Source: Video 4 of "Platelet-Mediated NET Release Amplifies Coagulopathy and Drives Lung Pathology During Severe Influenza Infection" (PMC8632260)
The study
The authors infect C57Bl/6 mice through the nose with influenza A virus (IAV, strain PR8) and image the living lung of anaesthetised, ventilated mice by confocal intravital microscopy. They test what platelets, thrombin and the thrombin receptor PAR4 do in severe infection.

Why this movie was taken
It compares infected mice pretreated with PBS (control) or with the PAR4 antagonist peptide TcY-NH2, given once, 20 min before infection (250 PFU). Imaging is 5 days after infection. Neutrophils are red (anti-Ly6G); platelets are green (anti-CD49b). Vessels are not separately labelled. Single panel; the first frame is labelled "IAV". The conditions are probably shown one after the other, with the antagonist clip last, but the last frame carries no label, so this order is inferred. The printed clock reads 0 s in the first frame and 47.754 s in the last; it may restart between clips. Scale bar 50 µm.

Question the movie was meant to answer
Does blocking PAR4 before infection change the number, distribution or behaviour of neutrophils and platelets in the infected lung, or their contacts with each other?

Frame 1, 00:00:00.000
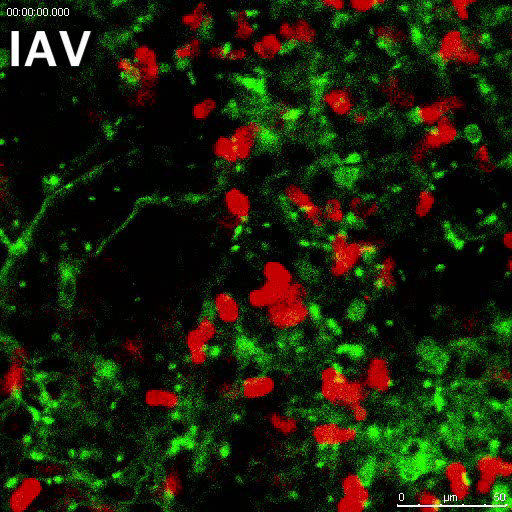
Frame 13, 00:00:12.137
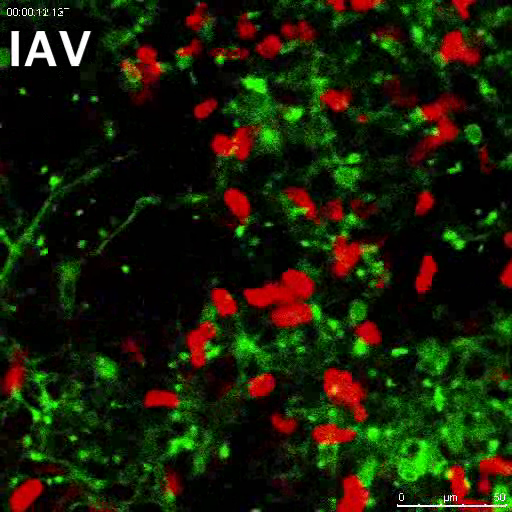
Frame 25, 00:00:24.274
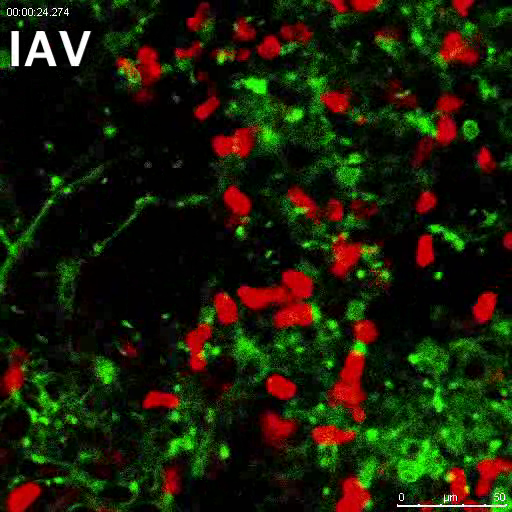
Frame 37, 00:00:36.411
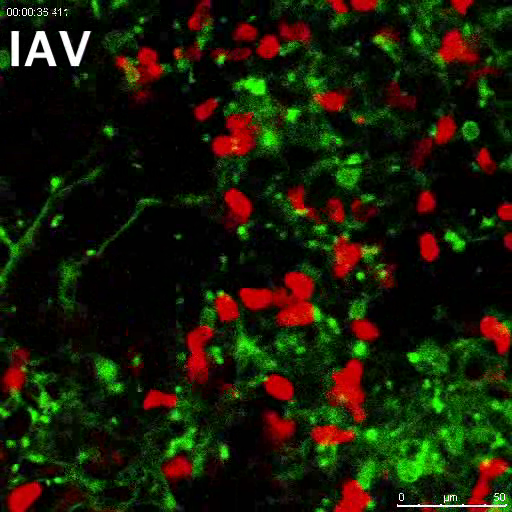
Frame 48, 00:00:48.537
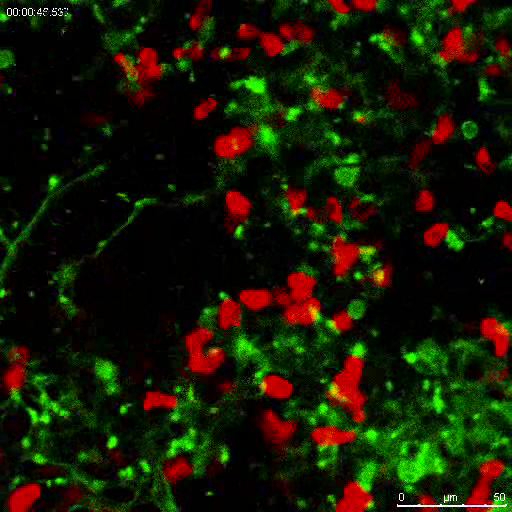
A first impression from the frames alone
Loss of the diffuse CD49b background may report restored vessel tightness as well as fewer platelets. The control lung shows a stable CD49b haze, thin wall-like lines and cell-sized bodies as well as platelet-sized dots. All are nearly absent in the antagonist lung, although moving CD49b specks are still detected there. Loss of aggregates alone would not remove the lines and meshwork. CD49b is known on some epithelial and stromal cells, and thrombin signalling is known to affect barrier function. If the antibody was given through the blood, the meshwork may mark places where it leaked through injured endothelium, so the drop in labelled area could partly measure leak. Staining, depth or detector differences could also explain it.

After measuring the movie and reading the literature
Diffuse platelet-marker mesh vanishes; leak not shown
In one filmed flu-infected mouse lung most of the standing "platelet" label is a broad fixed mesh rather than separate dots, and it is almost gone in the one lung filmed after a thrombin-receptor blocker, but nothing in the films shows that leaky vessels cause it.

The tests that would decide the leak reading, a plasma dye, isotype antibody and second platelet marker in antagonist lungs, cannot be run on these files. The cause is therefore untested.

The observation holds, in one field per condition. Persistent green above 20 covers about a third of the untreated infected field and 0.2% of the antagonist field. Structures about 5 um or wider make up 79% of persistent green in the untreated field. Lines and bodies stay in place; the two measured bodies are about 7 and 10 um, leukocyte-sized.

Dim staining alone does not explain it. Moving specks in the antagonist field are 0.57-0.84 as bright, at similar density, while persistent green is a tenth or less. Rescaling leaves the gap, and noise gives no sign of lower gain.

The mesh is present in 4 of 4 untreated infected fields and near-absent in 4 of 4 others: antagonist, anti-CD18, CD41 knockout and uninfected. So it is not peculiar to PAR4 blockade. The first reader argued that loss of aggregates would not remove the mesh. That is not secure: wide and focal label fall about equally with antagonist, 10.5- and 9.5-fold, and the mesh also goes with CD41 loss or CD18 block. Those animals lose less weight (Fig. 2D), so less injury is confounded with fewer platelets.

For leak: antibodies entered by the jugular vein, the antagonist lowered wet/dry ratio (Fig. 5J), and green coincides with moderate albumin. Against: the brightest albumin carries less green (biased by subtraction), and DNase lowers wet/dry ratio while CD49b aggregate counts stay high (Fig. 3D,H), though counts are not mesh area. Wet/dry ratio measures water, not antibody passage.

I favour platelet material, confluent or out of focus, as the main source (about 0.55). One prediction of its plugged-capillary form failed: albumin was not lower inside the green. NK cells are a likely source of some bodies, since HMa2 labels them and they enter flu lungs. CD49b on lung structural cells remains open.

The paper reports fewer aggregates and less oedema with the antagonist, and Fig. 2E shows the haze by eye, but what I read does not separate diffuse from focal label. The nearest other study measured dextran leak beside CD49b+ aggregates, the right design. What is left as new is small: in this untreated field, 72% of label at threshold 20 lies in confluent objects of 1000 um2 or more, but 39% at 40 and 12% at 80, so the share depends on threshold.

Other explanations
1. Leak of antibody onto extravascular CD49b (first reader), about 0.15 as main source. For: jugular injection; lower wet/dry ratio with antagonist (Fig. 5J); green coincides with albumin, rising from frac>15 0.091 at albumin 0-8 to 0.246 at 32-64 in Video 2b, which fits leak into septa as well as vessels. Against: brightest albumin (128-200) carries less green (0.039 and 0.065; subtraction biases this down); the static mean did not build up over 47 s (29.3 to 25.5; too short to be strong); DNase dissociation.
2. CD49b+ leukocytes such as NK cells: about 0.10 for the mesh; likely but untested for the bodies (2 measured). HMa2 labels NK cells, larger and fainter than platelets; NK cells accumulate in IAV lung. Does not give lines or broad haze.
3. Infection-induced CD49b on endothelium or epithelium: about 0.10; no test here.
4. Field, depth or patchiness alone: about 0.10. One field per condition; two infected fields in Video 2 differ twofold, not hundredfold.
5. Gain or display alone: <0.05, though movers are 16-43% dimmer, so a modest contribution is possible. Autofluorescence: little outside the green channel in unlabelled uninfected lung (Supp. Fig. 1); infected unlabelled lung not shown.

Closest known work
Nearest: PMC8632260 (source, opened): aggregate and oedema loss with PAR4 antagonist. Left as new: only the split of persistent CD49b into wide and focal parts, in these fields.
PMC10906226 (opened in passages): i.v. anti-CD49b, Ly6G and FITC-dextran in smoke-exposed flu lung; aggregates, blocked vessels, then dye leak. Same association; leak measured by dye; no PAR4 block; haze not used as a leak readout in passages read.
PMC3176312 (opened in passages): i.v. HMa2 in liver; depletion removes CD49b+ particles; NK cells also labelled. Not infected lung.
PMC8086046 (opened in passages): other cells may express CD49b; no background problem in cremaster.
PMC5210384 (opened in passages): in IAV mice dabigatran did not raise Evans blue permeability, warfarin did; no CD49b.
PMC5913326 (opened in passages): DX5+ NK cells accumulate in IAV lung.
PMC4593833 (search listing only): i.v. antibody compartment labelling in lung.

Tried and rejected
Gain or display scaling as whole cause; drift or splice. Albumin-void test for unperfused capillaries: failed, against my preferred reading in its plugged form. Haze enriched at brightest albumin: not seen, weak because of subtraction. Haze as freely circulating antibody: unlikely, since dark areas crossed by moving specks stay dark (a check map; inference). Mesh area also flickers more than dark area (specks above 50: 0.0241 versus 0.0075), so it is not wholly inert; brighter pixels are noisier, so this was not interpreted. A mesh-selective loss with antagonist: not supported (wide and focal both fall about tenfold). Wrong coordinates for the upper body in a check were corrected in a check.

